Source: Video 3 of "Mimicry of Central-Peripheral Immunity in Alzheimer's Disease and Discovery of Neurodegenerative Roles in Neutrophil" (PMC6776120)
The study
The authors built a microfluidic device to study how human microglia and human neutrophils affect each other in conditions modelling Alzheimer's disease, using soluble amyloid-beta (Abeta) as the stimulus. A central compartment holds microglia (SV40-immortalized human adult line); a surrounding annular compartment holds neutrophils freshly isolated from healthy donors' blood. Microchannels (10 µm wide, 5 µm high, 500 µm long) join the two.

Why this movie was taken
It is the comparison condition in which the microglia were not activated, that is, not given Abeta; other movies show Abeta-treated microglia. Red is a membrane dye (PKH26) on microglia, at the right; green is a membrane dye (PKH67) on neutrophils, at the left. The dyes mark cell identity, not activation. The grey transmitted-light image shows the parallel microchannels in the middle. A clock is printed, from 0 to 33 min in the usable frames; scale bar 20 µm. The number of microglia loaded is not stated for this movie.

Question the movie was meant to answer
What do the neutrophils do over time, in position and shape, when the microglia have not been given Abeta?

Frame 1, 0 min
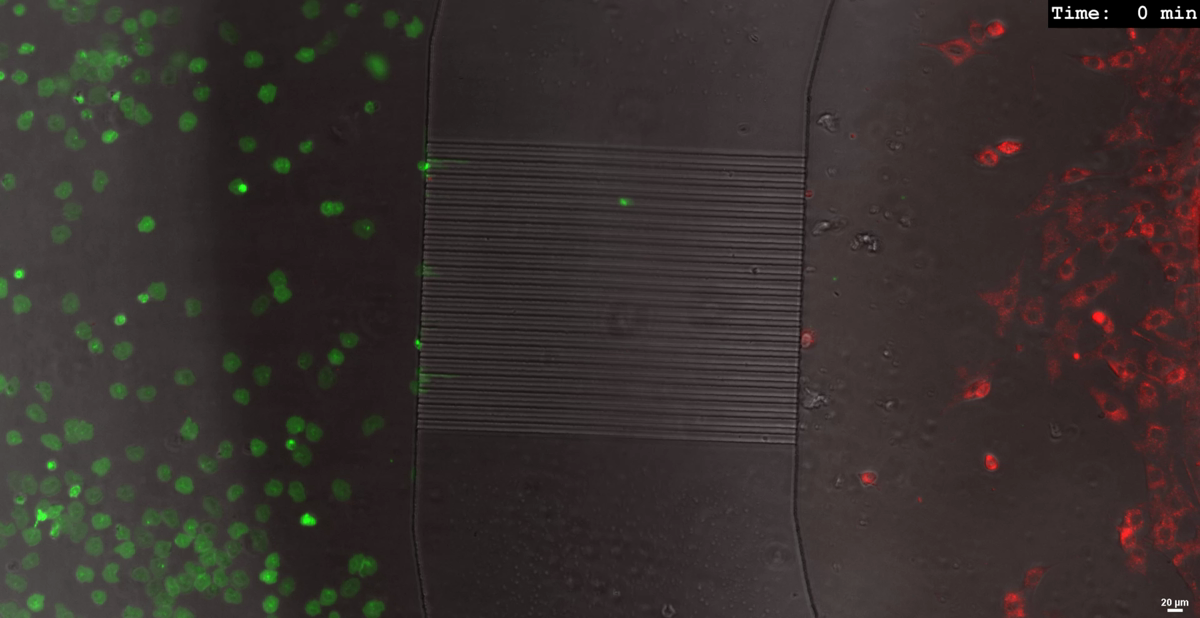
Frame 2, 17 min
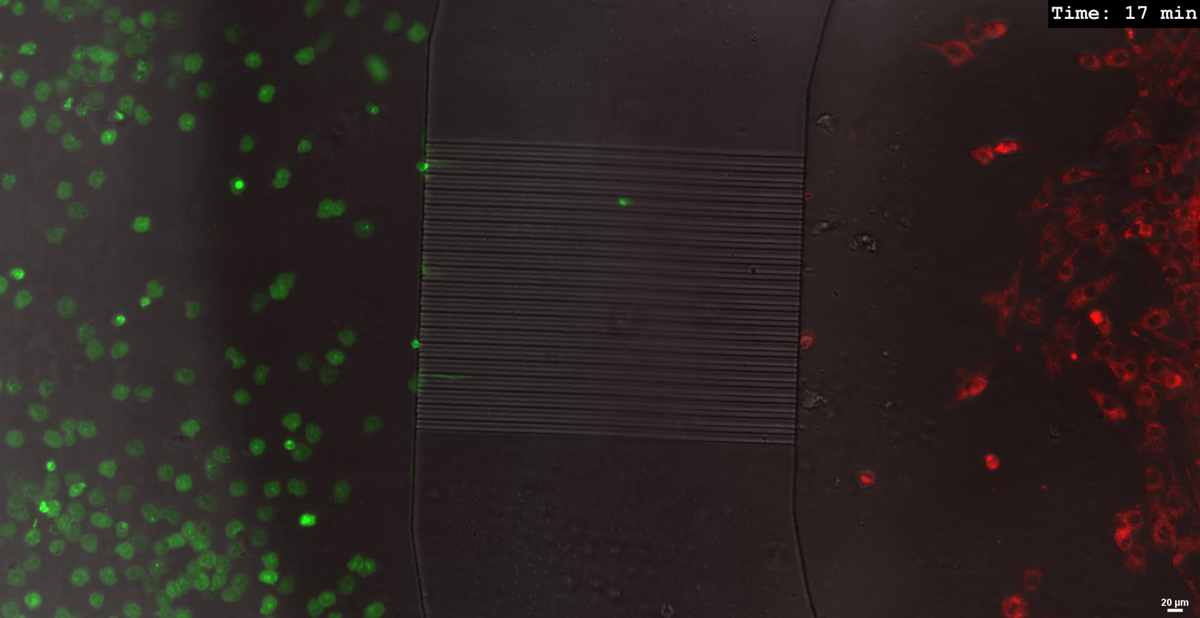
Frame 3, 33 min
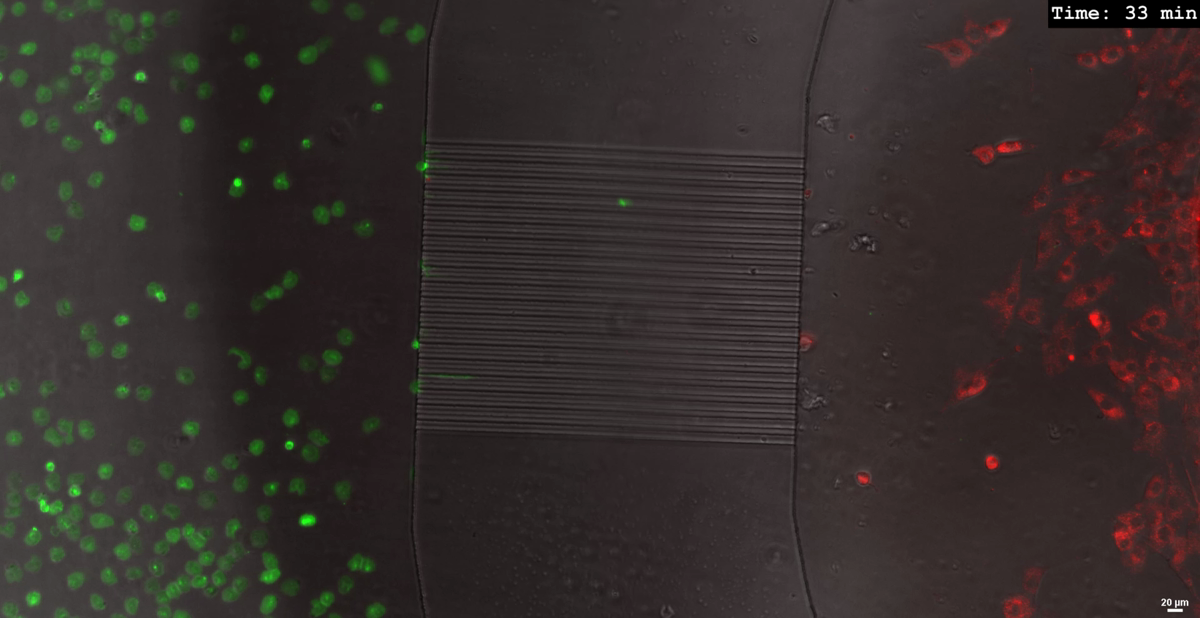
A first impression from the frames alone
Population-wide retraction of neutrophils that started broadly spread but unpolarised. Frames: most PKH67-labelled neutrophils begin as broad, dim, notched discs a little over 20 µm across, and by 33 min many are smaller and brighter, with areas roughly 15 to 25% lower (from the notes). They barely change position. Knowledge: a suspended neutrophil is about 10 µm wide, so a 20 µm disc suggests adhesion and spreading, a common sign of priming on glass or plastic. Inference: the 'unstimulated' neutrophils may have been primed by isolation, dye labelling or loading, and then relaxed or let go of the floor. If so, the control contains a fading activation state rather than resting cells. Deterioration, osmotic shrinkage or a focus change remain possible.

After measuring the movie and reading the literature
Control neutrophils start flattened, then shrink back
In the single movie meant to show unstimulated neutrophils, most cells begin as wide flat-looking discs and 66 of 71 followed cells cover less area an hour later while staying roughly in place, although why they do so was not tested.

What was not tested comes first. There is one control movie of five frames, with no viability dye, contact imaging or microglia-free comparison. The shape change is measured; its cause is inferred.

The first reader saw broad discs becoming smaller while staying put. That holds. By 33 min about 61 of 78 tracked cells were smaller, with a median loss of 15%. By 66 min, in frames the reader did not use, about 66 of 71 were smaller and the median loss was 34%. Overlapping cells at the start could inflate this, but 25 isolated cells show radius falling from 10.4 to 8.05 µm. Mean brightness rose clearly only by 66 min. Total dye fell 21%, so it was not conserved.

A focus change is unlikely to explain it. Five compact bright objects did not narrow, and blurring the last frame enough to recreate the first would have enlarged the one tested far beyond what is seen. Cell edges did sharpen somewhat, so a minor focus contribution remains. Transmitted-light contrast rose at the cells and not persistently elsewhere, consistent with thickening.

In both Abeta movies the neutrophils start compact, 11.7 and 12.6 µm wide, so the broad start was found in one movie of three. They nevertheless lose 19% and 25% of area and become rounder over two hours. The decline is therefore shared, and weaker there. This favours an effect of time in the chamber, whether relaxation or deterioration, over anything specific to the control.

My reading is that cells flattened on the coated floor before filming and then retracted. Methods report poly-L-lysine and a ten-minute attachment step, and mouse neutrophils spread on that coating without attractant (PMC11927589). Coating alone does not explain why the other two movies start compact. Primed human neutrophils revert over 30 to 120 min (PMC5470826), so the first reader's idea of fading priming is possible but unproved. Some late cells look crumpled, so stress is nearly as likely as relaxation.

The passages read in the paper do not mention the change; they say only that migration and polarity were not noticeable. Figure 5A and Supplementary Figure 5 show broad discs as the activated form, and the first control frame resembles that in width. Recruitment counts are unaffected. The practical point is narrow: cell size is a safe sign of activation only if time after loading is matched. A z-stack with viability dye, without microglia and on coated and uncoated floors, would decide between the explanations.

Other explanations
Focus change: about 5%. Against: compact objects, steady microglia and device, blur test. For: edges sharpen modestly; the compact objects may sit at another height.
Bleaching with a fixed threshold: about 3%. Against: own-half-maximum edges also retreat.
Segmentation merging at the start: about 3% as sole cause. For: rising segment count. Against: 25 isolated cells.
Osmotic volume loss: about 10% as main cause of decline. For: volume cannot be measured. Against: microglial area steady, though in another compartment; a disc twice a suspended cell's width would need about eightfold volume if spherical.
Deterioration, apoptosis, phototoxicity or drying as the reason for retraction: about 40%. For: some cells crumpled or lobed by 66 min; rounding also in both Abeta movies, with slowing clear in one. Against: nothing decisive; no viability dye.
Signal from untreated microglia: about 5%. No microglia-free movie; no difference between regions.

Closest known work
Nearest opened: PMC11927589. Mouse neutrophils spread on poly-L-lysine glass without chemoattractant, centroid stationary, maximal within 5 min. Same: stimulus-free spreading on this coating. Differs: mouse, 12 min of imaging, no later retraction in the passages read.
PMC5470826 (opened): primed human neutrophils revert spontaneously over 30-120 min. Same: direction and time scale. Differs: suspended, deliberately primed, aspect ratio rather than area.
PMC10165398 (abstract only): partial adhesion loss drives rounding in other cells. PMC8951213 (abstract only): poly-L-lysine contact kills THP-1 monocytes, with swelling.
Left as new: only the measured hour-long area loss in this paper's control, and its resemblance at the start to the paper's own activated form. Ten title/abstract searches found no such report, which is weak evidence of absence.

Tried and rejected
Focus (compact-object widths, synthetic blur), stage drift, bleaching with fixed threshold, display gain (frame 2 darker overall but on the trend), saturation (under 240 pixels per frame), regional effect, microglial shrinkage. Limits of these: compact objects were hand-picked, five of 29 bright peaks, because many other peaks lay in spread or moving cells; the blur test used one such object. The first comparison script for Video 2 stopped at frame 37; the rerun reached frame 41 with frame 37 giving no cells. I withdrew an earlier statement that cells in the Abeta movies change little in size: they lose 19-25% of area. Unpolarised was checked only by eccentricity (0.54 to 0.50).

